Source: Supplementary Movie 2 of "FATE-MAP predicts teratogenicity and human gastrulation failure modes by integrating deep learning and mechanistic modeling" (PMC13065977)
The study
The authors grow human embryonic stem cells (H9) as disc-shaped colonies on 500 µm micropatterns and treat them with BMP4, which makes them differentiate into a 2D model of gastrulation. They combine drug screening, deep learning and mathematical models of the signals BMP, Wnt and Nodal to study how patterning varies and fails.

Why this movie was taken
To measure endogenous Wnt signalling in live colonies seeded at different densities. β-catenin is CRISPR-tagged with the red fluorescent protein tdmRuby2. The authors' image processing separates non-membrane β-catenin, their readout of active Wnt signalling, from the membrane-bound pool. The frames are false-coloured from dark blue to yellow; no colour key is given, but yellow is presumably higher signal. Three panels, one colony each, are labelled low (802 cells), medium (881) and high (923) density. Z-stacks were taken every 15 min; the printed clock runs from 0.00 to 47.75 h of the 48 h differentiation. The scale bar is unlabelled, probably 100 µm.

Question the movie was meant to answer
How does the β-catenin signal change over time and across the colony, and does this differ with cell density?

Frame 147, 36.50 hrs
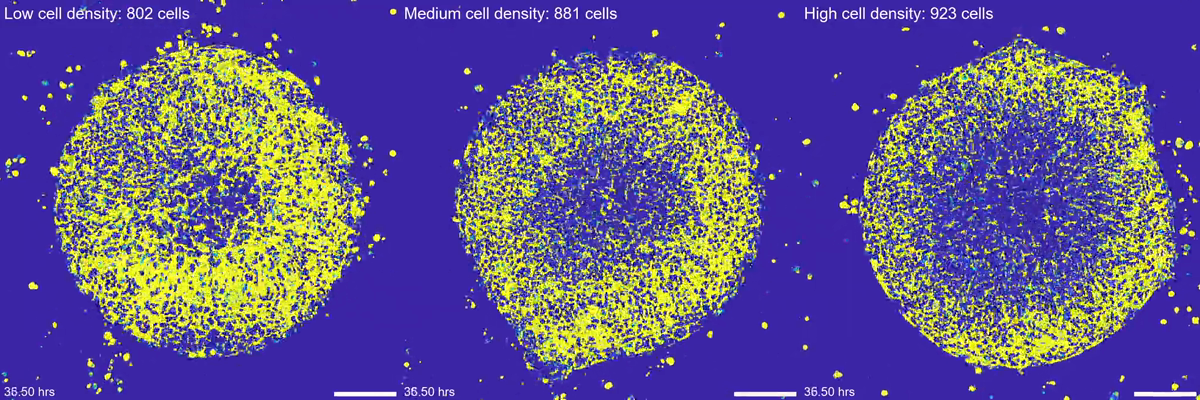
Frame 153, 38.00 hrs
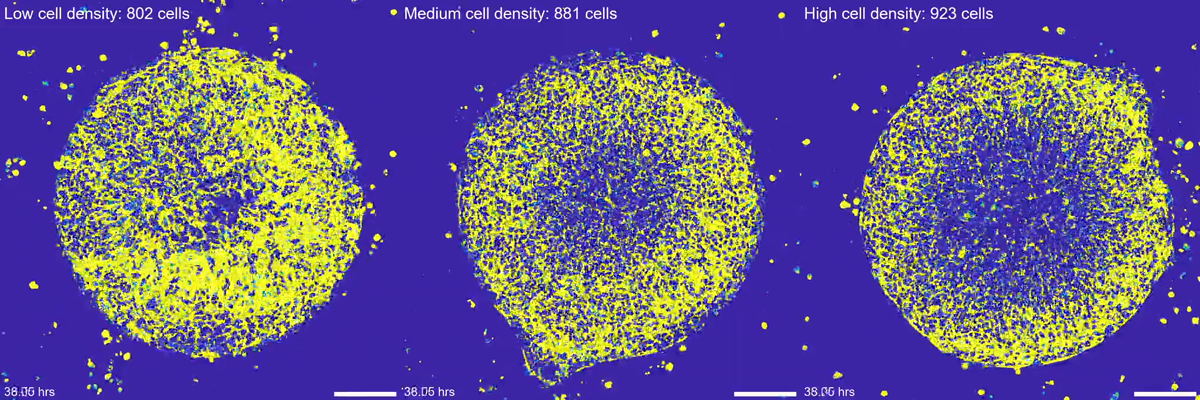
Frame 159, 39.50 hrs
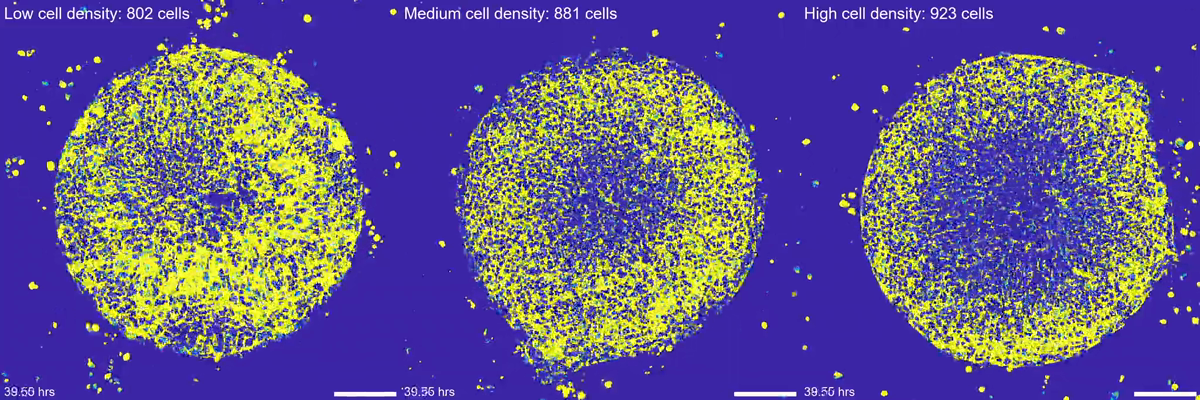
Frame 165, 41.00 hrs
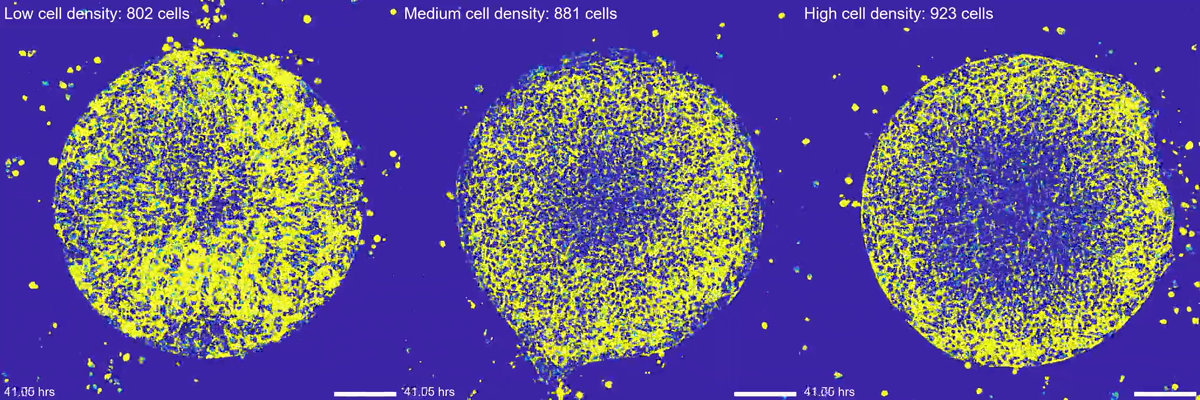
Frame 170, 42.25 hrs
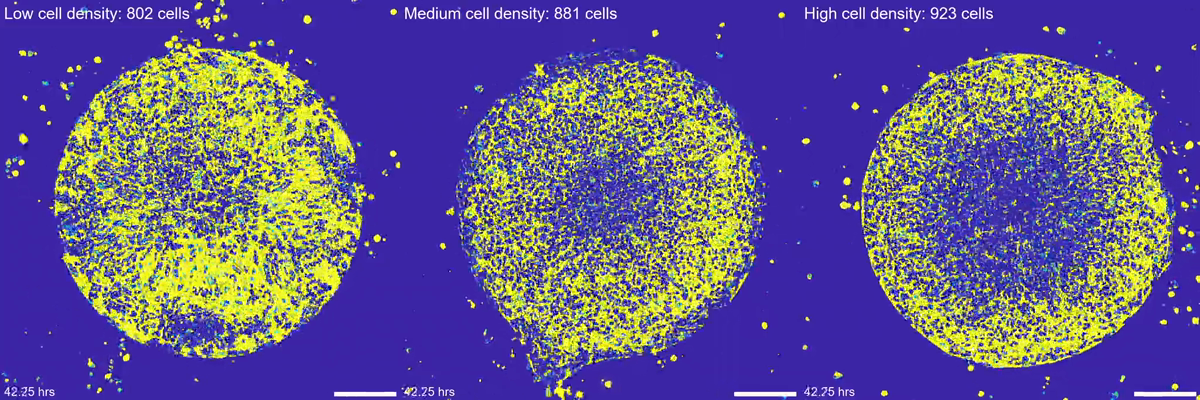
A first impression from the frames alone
Rim fading occurs only in the colony without a smooth, cable-like edge, and does not follow density order. Seen: from about 38 h the low- and high-density colonies have smooth, rounded margins, with a thin continuous edge line in places, and their outer cells stay strongly labelled apart from local pockets. The intermediate medium colony keeps a ragged margin with an outgrowth, and it alone develops a pale rim around much of the disc. Inference: because the outlier is the middle density, rim fading may follow the mechanical state of the edge (taut and confined versus spreading off the pattern) rather than cell number. Spreading rim cells could thin, disassemble junctions, or leave the Wnt-high state. The alternative is normal colony variability in extra-embryonic-like differentiation.

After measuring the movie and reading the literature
One gastruloid loses beta-catenin at its rim
In a film of three stem-cell discs only the middle-density one (1 of 3) loses beta-catenin around most of its edge in the last hours, but its edge becomes measurably ragged only after the fading has started, and the paper's plots show late rim fading in a few other discs, including low-density ones.

Said first: the cause of the pale rim is untested. The film has no fate marker, actomyosin, height or independent outline, and one disc per density.

The movie follows tagged beta-catenin in three BMP4-treated discs of human embryonic stem cells. The first reader saw that only the medium-density disc develops a pale rim late, that it also has a ragged edge, and proposed that edge mechanics rather than cell number controls rim signal.

The pale rim is real, in 1 of 3 discs. Measured against a fixed circle, medium rim signal relative to the neighbouring ring drops from 0.72 to 0.44 between 36 and 46-48 h; low rises from 0.76 to 0.96, high drifts from 1.10 to 0.96. At the end 15 of 24 medium sectors have a rim below half the ring, against 1 and 0. The ring falls far less, so uniform bleaching is not the reason. The authors' masked stills show the same dim rim.

The proposed cause is not supported. The medium rim leaves its earlier range at 39-41 h; edge roughness does so only at 43-44 h, and not at all at one of four outline thresholds. Where both were found on resampling, the rim came first in 89-99%. But the outline comes from the same fluorescence and is noisier, so this order is a lead. Fading affects 20 of 21 sectors outside the outgrowth. Sectors further out fade more, but not significantly without the outgrowth. Low and high discs had outgrowths and kept signal there.

Some evidence goes the first reader's way. The low rim brightens as its edge smooths, roughness and rim correlate at about -0.5 within two discs late on, and the outgrowth sectors lose most.

The paper prints 24 single-colony kymographs. By eye, late rim fading is clear in 2 (one low, one medium) and weaker in about 3. The circular mask removes edge shape, so whether only ragged discs fade cannot be checked. Fig. R14 plots 40-60 µm from the edge and does not help.

The likeliest account, inferred, is variable maturation of the outermost extra-embryonic-like ring. The nearest opened paper, PMC6814242, places such cells outermost and reports a slight drop in peak Wnt from 40 to 47 h. That only about 5 of 24 plots show fading counts against a common step. Flattening or cell loss at the rim and a focus effect remain open.

What is left as new is only the order, fading then roughening, in one disc.

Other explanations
1. Edge mechanics or spreading causes rim fading (first reader). About 15%.
For: at 46-48 h the colony with the most broken margin (1 of 3) has the pale rim; the low rim brightens (0.53 to 0.96) as its edge smooths; in medium, sectors lying further out lose more (rho -0.53, rotation/reflection p 0.02), and the 3 outgrowth sectors lose more than the rest (-0.30 against -0.16).
Against: without the outgrowth rho is -0.33, p 0.21; roughness at 36-42 h does not predict fading (rho -0.05, p 0.82); fading is detected before roughening; outgrowths in the low and high colonies keep signal. At the lowest outline threshold the medium edge stays within about 3 µm of its circle throughout, so there is no general spreading. Tension itself is not measured.

2. Flattening, detachment or loss of rim cells, fading and ragged edge sharing one cause. About 20%.
For: by eye the faded rim has faint, sparse, elongated junctions and gaps at 44-48 h. Fading first and roughening soon after is also what this predicts.
Untested: height, nuclei, cell death.

3. Focus, projection, tilt or uneven illumination in that well. About 10%.
For: one colony, thin margin.
Against: ring changes little while the rim halves over most of the circumference.

4. Density as the driver. About 5%.
Against: 881 fades, 802 and 923 do not; fading and non-fading kymographs occur within one density group. Three colonies cannot exclude a density effect.

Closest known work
Nearest opened: PMC6814242 (keyword passages; its figures not viewed). GFP-beta-catenin hESC micropatterns with BMP4. Same: ring-like non-membrane beta-catenin with a stationary outer edge, outermost extra-embryonic cells, peak signal slightly lower at 40-47 h, colonies that contract then fill the pattern. Differs: 800 µm colonies, averages, no edge-shape scoring or rim-fading variability in the passages read. It notes NODAL signalling falling at the edge in some colonies.
PMC7728446 (opened, passages): outermost ring GATA3/CDX2/KRT7 positive, epithelial with ZO-1, mixed trophectoderm- and amnion-like. Fixed samples; no beta-catenin dynamics in the passages.
PMC13065977 (source, opened): plots late rim fading in a few colonies without discussing it.
PMC13108843 (abstract only): raised actomyosin contractility blocks beta-catenin-dependent mesoderm induction; not about the rim.
PMC10064534 (abstract only): ring-confined hiPSC colonies have distinct edge actomyosin.
Left as new: only the order in one colony, rim fading before visible edge roughening.

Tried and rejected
- My earlier statement that fading begins at about 36 h: withdrawn. The decline before 39-41 h stays within baseline scatter.
- "Independent of cell number": withdrawn as a claim; three colonies and by-eye kymographs cannot show it.
- Order test: rim 41 h; roughness 44, 44, 43 h and not detected, at thresholds 0.02, 0.03, 0.06, 0.10. Rough-first in 0-5% of resamples with both onsets; roughening undetected in 2-65%. A noisier roughness signal could itself be detected later, which would favour this order.
- Outline roughness from a thresholded mask: caught debris; replaced by a fixed circle and low-threshold outline.
- Within-colony roughness/rim correlations: about -0.5 in medium at 36-45 h and low at 39-48 h. They favour the first reader but share pixels, so not counted as causal.
- Outward position predicting fading: not significant without the outgrowth.
- Uniform bleaching: ring argues against it.
- Edge-line score: medium 0.31 to 0.08 of sectors, low 0.16 to 0.48 (36 to 47 h), as the first reader said; high 0.44 to 0.31, against a stable cable. It tracks rim brightness.
- Kymographs were scored by eye and only partly enlarged; no pixel data.

